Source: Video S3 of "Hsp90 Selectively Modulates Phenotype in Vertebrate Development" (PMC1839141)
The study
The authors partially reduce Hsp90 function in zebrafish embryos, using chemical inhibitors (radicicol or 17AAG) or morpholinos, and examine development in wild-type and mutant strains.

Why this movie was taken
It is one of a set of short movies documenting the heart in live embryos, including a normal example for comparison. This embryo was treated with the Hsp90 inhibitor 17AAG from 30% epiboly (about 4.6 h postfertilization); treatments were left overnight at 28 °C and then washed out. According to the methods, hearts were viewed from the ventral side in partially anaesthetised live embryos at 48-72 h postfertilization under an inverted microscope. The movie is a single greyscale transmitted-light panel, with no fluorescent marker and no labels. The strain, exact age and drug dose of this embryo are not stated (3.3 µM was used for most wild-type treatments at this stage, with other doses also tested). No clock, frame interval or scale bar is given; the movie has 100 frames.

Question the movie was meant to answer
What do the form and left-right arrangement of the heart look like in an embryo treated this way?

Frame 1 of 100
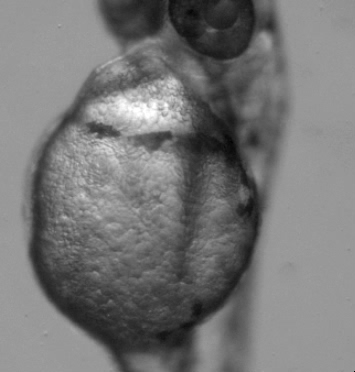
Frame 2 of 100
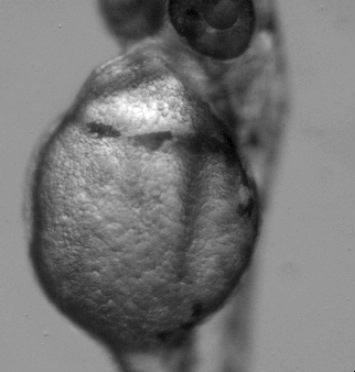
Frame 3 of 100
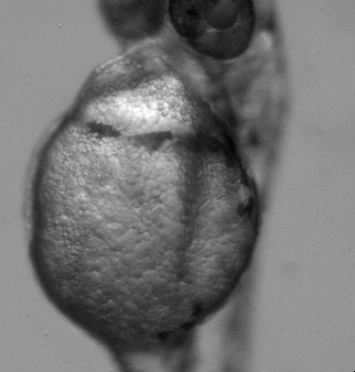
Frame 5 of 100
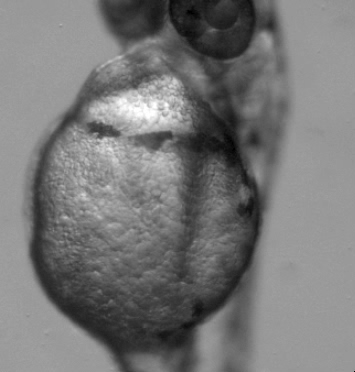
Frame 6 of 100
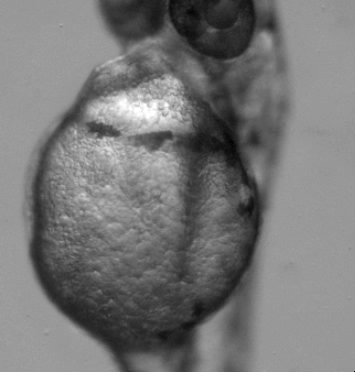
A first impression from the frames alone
Probable mirror-image atrium and ventricle in a heart that still beats one-to-one. The venous inlet (probable atrium) empties away from the visible trunk, and the rounded chamber (probable ventricle), which fills about a frame later, lies toward the trunk. According to the notes, this is the mirror image of the study's normal example. In an unmirrored ventral view with the head up, it would put the atrium on the embryo's right and the ventricle on its left. Left-sided Nodal signalling normally sets the opposite arrangement. Rhythm and handover between chambers look intact, so early Hsp90 inhibition may have affected sidedness without affecting contraction. The oblique view, unknown image handedness and single embryo keep this at moderate confidence.

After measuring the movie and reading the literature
Drug-treated fish heart looped the wrong way
In one zebrafish embryo treated early with an Hsp90 blocker, the two heart chambers appear to lie in mirror-image positions while beating in a regular one-to-one rhythm, which is what the authors' own caption for this movie already says about the chambers.

In a normal zebrafish embryo seen from the belly, head up, blood enters an atrium on the embryo's left and passes to a ventricle on its right. The first reader thought this 17AAG-treated embryo shows the mirror image in a heart that beats one-to-one. The image supports this, and the authors' caption for the same movie already says it.

Two limits come first. The movie cannot show whether the image itself is mirrored, because no gut or liver is visible, and no marker names the chambers. It is also one embryo.

After removing drift, the heart has one steady rhythm, a beat every 7.45 frames for 13 beats. A second spectral peak is also in empty background and is mostly flicker. Two regions pulse in near antiphase: a corner on the flank away from the trunk, and a rounded chamber nearer the trunk. Timing suggests which is upstream. The lower edge and top of the round chamber fill after the corner empties in 13 of 13 beats each. The corner empties less than half a cycle before the round chamber does in 34 of 39 beat-tests, the order expected if the corner is the atrium. Against this, the trunk-side rim of the round chamber fills after the corner empties in only 3 of 13 beats, and an inner patch has opposite phase.

The normal example, Video S2, has its outer chamber on the other side of the picture. That chamber leads in 111 of 153 beat-tests, with mixed filling times, so the control agrees but is not clean. Video S4, labelled as reversed by radicicol, has its inlet on the same image side as Video S3. One image handedness thus fits all three captions. Videos S1, S5 and S6 cannot test side. In Video S3 the trunk is flipped too, so a mirrored normal embryo would look alike; the authors' scoring of live embryos makes that unlikely.

The source caption says the chambers develop normally and the loop is inverted. Figure 1M appears to show this embryo, with an arrow too coarse to settle chamber identity, and Figure 8 plots a dose-dependent rise in reversal.

The reader's mechanism, altered Nodal signalling, is untested here and in the paper. A cilia route is plausible from mutants in HSP90-interacting PIH proteins with randomised looping, but is inference. 'Without affecting contraction' is too strong, since force was not measured. The finding is probably real and already published.

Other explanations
1. Image mirrored, heart normal (about 0.08). For: trunk and heart flip together; no landmark fixes handedness. Against: S4 agrees with S3 and S2 disagrees under one handedness; the authors scored live embryos. Not excluded by the movie.
2. Chambers misassigned, round one is the atrium (about 0.09). For: rim fills early (3/13 after the corner); the ventricle arrow in Figure 1M touches the outer flank, though it points towards the round chamber and is too coarse to decide. Against: needs about two thirds of a cycle from atrial to ventricular emptying, against 34/39 beat-tests; the corner continues along the yolk edge as an inflow would.
3. Oblique pose of a normal heart: low, included above; from the left-ventral side a normal atrium should lie on the trunk side (inference).
4. Two rhythms (2:3 block): rejected; the second peak is in empty background.

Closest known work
Nearest: PMC1839141 (source, opened): same movie and same conclusion; it adds counts, and reports no beat timing in the passages read. Nothing of substance is left as new.
PMC6008050 (opened at passages): zebrafish mutants of PIH proteins, named for binding HSP90; twister and pih1d2;ktu mutants have immobile Kupffer's vesicle cilia and randomised left-right patterning, scored by heart looping. A possible route, by genetics and not by 17AAG.
PMC9148569 (opened at passages): dextral, reversed and non-looped hearts as classes; dextral bias remains without spaw.
PMC8230053 (opened at passages): review; dextral looping does not depend on contraction or flow.
PMC6044906 (abstract only): FKBP8-HSP90 and axonemal dyneins in mouse.

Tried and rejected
Second rhythm at 0.195 cycles/frame: background flicker. Drift: registered out. Duplicate frames: none. Claim that the S3 and S2 delays are equal (0.34 against 0.35-0.4): withdrawn, because S2 patches range from 0.36 to 0.53 and I had left one out. Beat order in S4: dropped, 0.394 cycles/frame may be aliased. Contraction direction within the corner: timings 0.60, 0.58, 0.57 with errors too large. Figure 1M arrow as proof of chamber identity: too coarse. Searches found no later direct test of Hsp90 inhibitors on zebrafish sidedness in this corpus; that is not proof of absence.

